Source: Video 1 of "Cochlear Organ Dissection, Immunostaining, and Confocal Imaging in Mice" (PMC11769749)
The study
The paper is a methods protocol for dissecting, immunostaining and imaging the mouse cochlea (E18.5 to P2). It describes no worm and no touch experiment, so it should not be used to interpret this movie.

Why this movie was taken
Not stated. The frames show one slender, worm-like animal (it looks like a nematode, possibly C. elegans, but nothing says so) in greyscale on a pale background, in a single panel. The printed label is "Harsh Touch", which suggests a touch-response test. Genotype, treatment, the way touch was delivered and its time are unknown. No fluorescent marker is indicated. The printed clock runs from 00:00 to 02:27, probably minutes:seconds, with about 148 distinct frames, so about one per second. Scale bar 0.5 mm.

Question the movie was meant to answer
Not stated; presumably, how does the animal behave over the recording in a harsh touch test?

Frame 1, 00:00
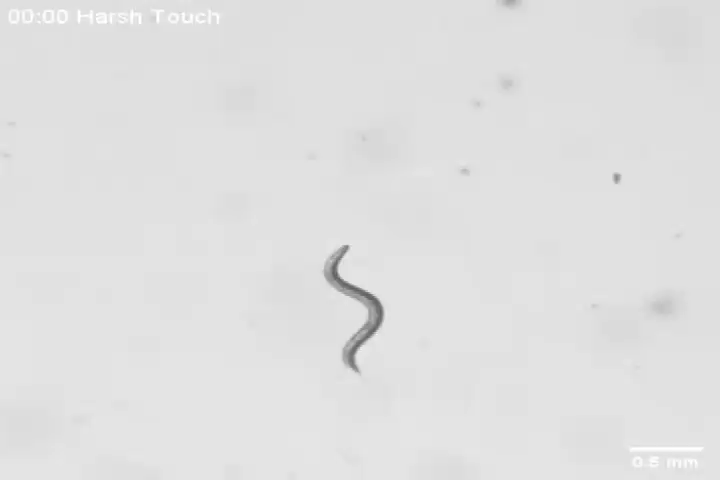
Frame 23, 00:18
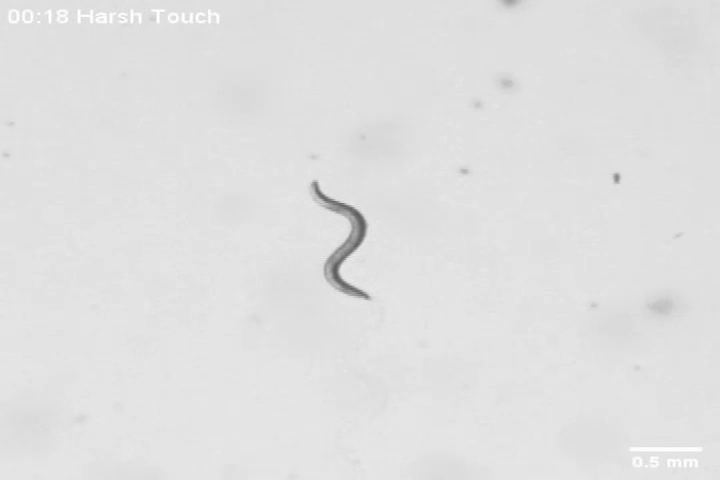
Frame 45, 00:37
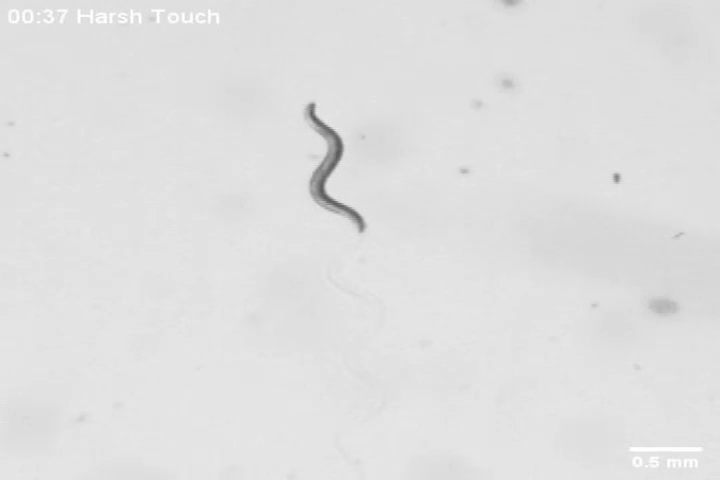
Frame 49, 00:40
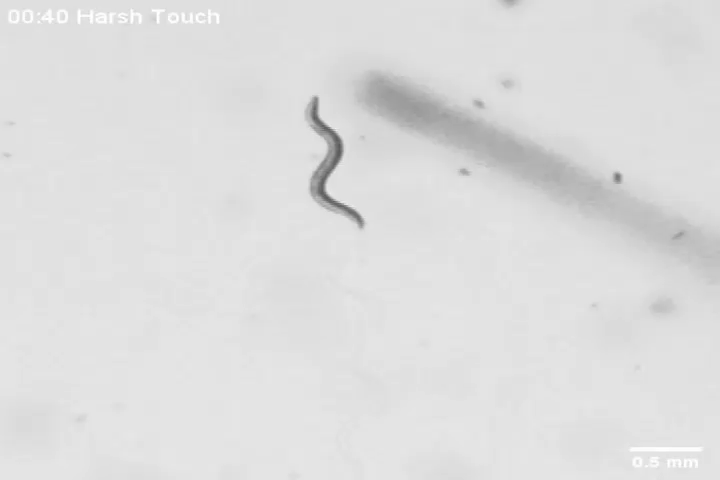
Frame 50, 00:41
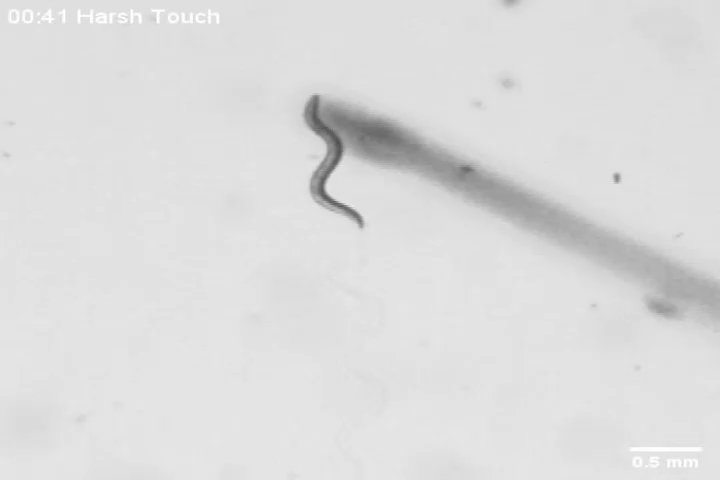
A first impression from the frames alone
The clock may count frames, so the slow crawling and the 50 s backing may be timing artefacts. Seen: the clock spans 147 units and the background counts about 148 distinct frames, almost exactly one image per unit. On that clock the worm crawls at about 0.03 mm/s, takes about 18 s per undulation and travels tail-first for about 50 s. Established: C. elegans on agar is usually several-fold faster, and a whole gentle-touch escape takes about 10 s. Inference: one common factor of about 5 would bring crawling to about 0.15 mm/s, undulation to about 0.3 Hz, backing to about 10 s and tool dwell to under 2 s, all ordinary values. A stamp made with a default one-second interval could therefore explain several oddities that the notes put down to low arousal, poor touch sensitivity or prolonged AVA activity. True slowness (food, genotype, temperature) is still possible, and the printed clock may be right.

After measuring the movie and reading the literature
The movie's clock probably counts pictures, not seconds
In this one movie the printed clock goes up by one for every picture, and both the worm and the hand-held probe look several times too slow on it, so the apparent sluggishness is probably a labelling artefact, although the missing camera data mean this cannot be proved.

The deciding test cannot be run: there are no camera data and no filmed timer, and an honest one-picture-per-second recording would carry the same stamps. What follows makes a wrong clock likely in this one movie, not proven.

One worm crawls on agar, is pressed with a probe, backs up, makes a deep turn and leaves. On the printed clock every step is slow. After removing 29 duplicate frames, 148 pictures remain, and the seconds digit matches picture number in 147; the exception is one stale stamp. A deliberately wrong clock matches in only 31.

On that clock the worm takes about 22 units per undulation, moves 0.026 mm per unit by its centre or 0.035 mm along its body, and backs for about 50 units. The first reader's 18 per undulation was too short.

Wild-type worms crawl off food at 0.47 Hz, with a slow group at 0.17 Hz, so the clock would have to be wrong by about 4 to 10; a factor of 5 is not singled out. A sluggish worm would stretch speed, undulation and backing alike, so these count as one test. The hand-held probe is the independent witness: it stays about 7 units, while hand-delivered touches usually last under 1 s, at most about 2.2 s. Those were gentle touches, so this supports without deciding. Slow, dwelling worms reverse often; this one makes no reversal in the measured stretches before and after its escape. No contraction of over 4% is seen, though planted ones are found; off food this is weak.

Counting bends avoids the clock. About two undulations, roughly four bends, precede the turn, and reversals that long usually end in one. The long backing therefore need not mean prolonged command-neuron activity, which was not recorded.

Some measurements do not fit a purely clock-made oddity. Wild-type worms escape faster after harsh touch, and after taps run faster for minutes. Here backing starts at 1.5 times the earlier speed, but averages 1.06, and later forward speed is 0.94 (95% interval 0.80-1.01). The head also slowed before contact. No uniform correction changes these, and one worm of unknown genotype cannot explain them.

The source paper, read in full with all its figures, concerns mouse cochlea; only its video still shows this worm. There are no other movies.

Verdict: probably a labelling artefact (about 0.7). No per-second rate or duration from this movie should be used without raw metadata.

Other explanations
1. Clock correct, this worm truly slow (genotype, drug, temperature, handling), whether by time-lapse or by thinning a faster video to 1 image/s: about 0.25. For: identical stamps expected; no lasting speed-up after touch (0.94); the head already slowing before contact. Against: 0.046 Hz is below even the slow wild-type mode; dwelling worms reverse often but 0 reversals are seen in units 0-36 and 109-147; the probe would rest on the worm about 7 s.
2. Clock wrong AND worm weakly aroused: included in the best explanation; one worm cannot separate genotype, handling or chance.
3. Playback or frame-rate conversion causes the slowness: about 0.02. The regular 5-to-6 duplication comes after stamping and leaves the stamp intact.
4. Wrong scale bar: about 0.02; cannot change period, backing time or tool dwell.

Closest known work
Nearest: PMC7986531 (passages read), harsh touch of wild-type worms on agar off food, filmed at known 25-30 images/s, undulation modes 0.47 and 0.17 Hz, faster after touch. Same kind of assay; differs in known timing and in showing speed-up.
PMC3614513 (passages read): reversals of four or more body bends most often end in an omega turn; gentle touch. The count of about 4 here is similar.
PMC8932558 (passages read): tap reversals twice the spontaneous speed, then about 3 min of faster running; not seen here.
PMC7615967 (passages read): wire harsh touch, min:s labels, captured at 15 and played at 30 images/s; no evidence it is the source.
PMC5438190 (passages read): hand touch durations. PMC3610905 (passages read): slow states. PMC5886321 (abstract only): video metadata standards.
What is left as new: nothing biological; only that this file's seconds should not be trusted.

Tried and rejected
Defecation as a clock: no dips over 4% in about 104 usable units, with planted dips found (64 of 78 at 6%, 78 of 78 at 10%); smaller dips at units 26, 56, 122 and 130-131 (2.5-4%) have no regular 45-unit spacing and may be outline errors; off-food suppression makes this weak. Playback length as true rate: implausibly fast. Tool motion blur: no usable exposure ratio. Container metadata: none. Midlines at units 94-107 discarded because the body touches itself. Searching for the movie's true paper: similar assays, no match.

